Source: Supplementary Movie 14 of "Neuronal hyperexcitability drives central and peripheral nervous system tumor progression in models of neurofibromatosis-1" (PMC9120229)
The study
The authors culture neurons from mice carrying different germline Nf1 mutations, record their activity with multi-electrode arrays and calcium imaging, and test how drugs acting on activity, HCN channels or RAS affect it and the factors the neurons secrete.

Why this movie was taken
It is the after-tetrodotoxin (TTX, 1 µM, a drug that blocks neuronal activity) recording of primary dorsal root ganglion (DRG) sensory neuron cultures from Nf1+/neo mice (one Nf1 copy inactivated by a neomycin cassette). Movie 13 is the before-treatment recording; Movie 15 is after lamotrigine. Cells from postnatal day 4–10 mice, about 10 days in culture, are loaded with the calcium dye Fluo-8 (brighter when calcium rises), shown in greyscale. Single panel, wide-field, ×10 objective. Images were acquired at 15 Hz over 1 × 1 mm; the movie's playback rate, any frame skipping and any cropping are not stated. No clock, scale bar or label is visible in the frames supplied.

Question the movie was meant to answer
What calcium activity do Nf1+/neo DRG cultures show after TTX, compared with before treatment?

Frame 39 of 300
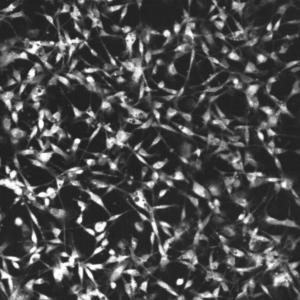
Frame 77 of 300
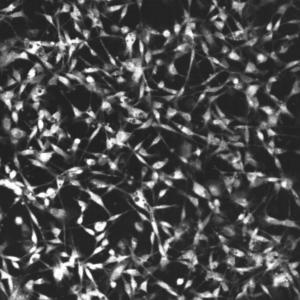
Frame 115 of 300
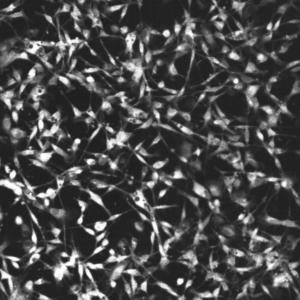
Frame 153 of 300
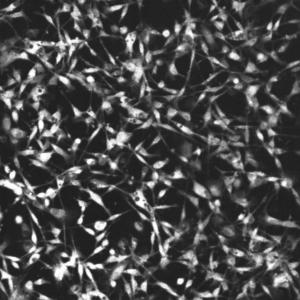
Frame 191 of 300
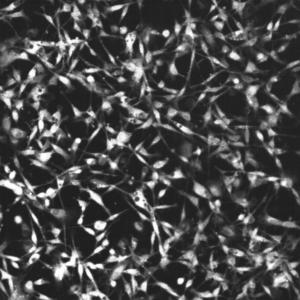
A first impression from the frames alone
A confined calcium source under TTX cycles near-regularly, with one nearly failed beat. The logged peaks (about 28, weak swell near 90, 153, 197, 274) are 62, 63, 44 and 77 frames apart. The weak swell falls almost exactly halfway between two full pulses. This suggests a slow pacemaker with a mean near 61 frames, in which one cycle failed to reach full release, rather than random events. The last pulse is the strongest. The adjoining large cell body barely changes, so the oscillator is confined to a process or a small flat cell. Store filling and release, stretch-gated entry, or a neurite using TTX-resistant sodium channels could all produce it. Five peaks are too few to prove periodicity.

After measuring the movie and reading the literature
Slow calcium pulses at one spot under TTX
In one sensory-ganglion culture recorded after a drug that blocks most nerve impulses, one spot about the size of a small cell brightened strongly four times and weakly once, but what kind of cell it is, what drives it and whether it keeps a beat are untested.

The tests that would name the cell and the cause (staining, channel and store blockers, the same cell before and after TTX, a longer recording) cannot be run on these files. What follows is one site in one movie.

That site, at x 130, y 110, brightens at frames 29, 154, 198 and 273, 16-25 quiet-period SDs above baseline, and swells weakly around frames 85-108. The strong pulses survive non-rigid registration and share a footprint. None of 268 other bright centres reaches 12 grey levels or three swells. That null misses cell edges: an activity search passes 5 of 13 sites, and one, (21,218), has four swells that I attribute to movement without proof. The observation is confirmed; the adjoining body does not pulse, though its baseline rises by a quarter.

The interpretation is only partly supported. Confinement to a process is not shown: the active oval, 10 x 5 pixels, is the size of repetitive sites in untreated movies, so a small separate cell fits. The pacemaker with one nearly failed beat depends on the swell. With it, intervals of 63, 62, 44 and 75 frames are more even than chance (p 0.009), less so with a 20-30 frame dead time (0.04-0.10); without it they are not (0.20-0.62). The swell is a plateau with a poorly matching footprint (r 0.52).

Sites with three or more pulses occur in 2 of 5 other movies, both Nf1+/neo DRG without drug (4 sites in Movie 13, 3 in Movie 11), and not in WT DRG, lamotrigine DRG or TTX retinal movies. Their rhythm is no guide: one of four such sites is even, three are not. The Fig. 5B Nf1+/neo trace is a Movie 11 cell (r 0.992), calibrating that movie at 0.6 s per frame, but two other printed traces matched no movie. Applying it to Movie 14 is an assumption; pulses would then last 7-12 s.

Fig. 5D places all TTX neurons at zero, so the paper does not report this site, which may not have been judged a neuron. A non-spiking cell is the best explanation (about 55%); a neuron with TTX-resistant channels (25%) and incomplete block (10%) remain. Slow oscillations under 1 uM TTX are known in striatal neurons and astrocytes, so slow kinetics alone cannot tell glia from neurons. What is left as new is a single instance in a DRG culture: a modest caution and a new case of a known kind.

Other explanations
1. Neuron or neurite using TTX-resistant Nav1.8/1.9 or calcium spikes: about 25%. For: such channels exist in DRG neurons (PMC2857352, abstract only); published untreated 'neuron' traces are equally slow. Against: no visible spread along a neurite; all TTX neurons plotted at zero in Fig. 5D. Untested.
2. Incomplete TTX block: about 10%. For: pulses resemble untreated waves. Against: 5 of 13 active sites pass here against 12 of 14 in untreated Movie 13, different fields, no well-level control.
3. Movement, focus, display: about 5%. Against: survives registration, cross-neck integrated intensity rises. For: site (21,218) shows four swells I attribute to movement; neck maximum is 253, so peaks may be slightly clipped; a neighbour at (121,100) changes during the weak swell.
4. TTX damage: about 5%. The paper reports death within 6 h; (222,11) jumps and stays high, but the neck recovers each time.
5. Local compartment of the adjoining cell (a question of place, separate from the above): about 30%. Resolution cannot separate overlapping cells; some single-event sites elsewhere are smaller still (8-20 px area), so small active areas are not unusual.
6. Stretch-gated entry: untested.

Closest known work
Nearest opened: PMC3893197, spontaneous slow calcium oscillations in striatal putative neurons and astrocytes persist in 1 uM TTX (rates 123% and 92% of control) and depend on IP3-receptor stores; median duration about 18 s in putative neurons. Same: slow, TTX-insensitive, single cells, and it shows that slow kinetics do not separate neurons from glia. Differs: striatal slice. 
PMC10564127 (opened): spontaneous isolated, microdomain and simultaneous transients in zebrafish DRG satellite glia, reduced by GsMTx4, changed by thapsigargin. Same: DRG. Differs: in vivo fish; no TTX result in the passages read.
PMC10060658 (opened): evoked oscillating transients of 2-20 s in iPSC astrocyte/sensory neuron cultures, by electrode array.
PMC6277884 (abstract only): TTX-resistant astrocyte oscillations in epileptic hippocampus. PMC2857352 (abstract only): TTX-resistant sodium channels in DRG neurons.
Left as new: one instance in a mouse Nf1+/neo DRG culture, in a movie whose plotted summary is zero.

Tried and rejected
Movement and focus as the cause of the four strong pulses: rejected; for the weak swell only partly. Shared rhythm with untreated cells: not supported. Of four repetitive untreated sites, one is even (58, 66, 69 frames); the others vary (46, 74, 20, 85, 32; 44, 103, 71; 49, 37, 76, 48, 47). My earlier wording 'similar intervals' and '2 sites each' was too generous and is withdrawn. Fig. 5B WT and Fig. 5D vehicle traces did not match Movies 10 or 13 (r 0.67 and 0.54). Raw range maps were dominated by cell movement. Literature searches for Schwann, fibroblast and Nf1 calcium oscillations gave nothing closer.

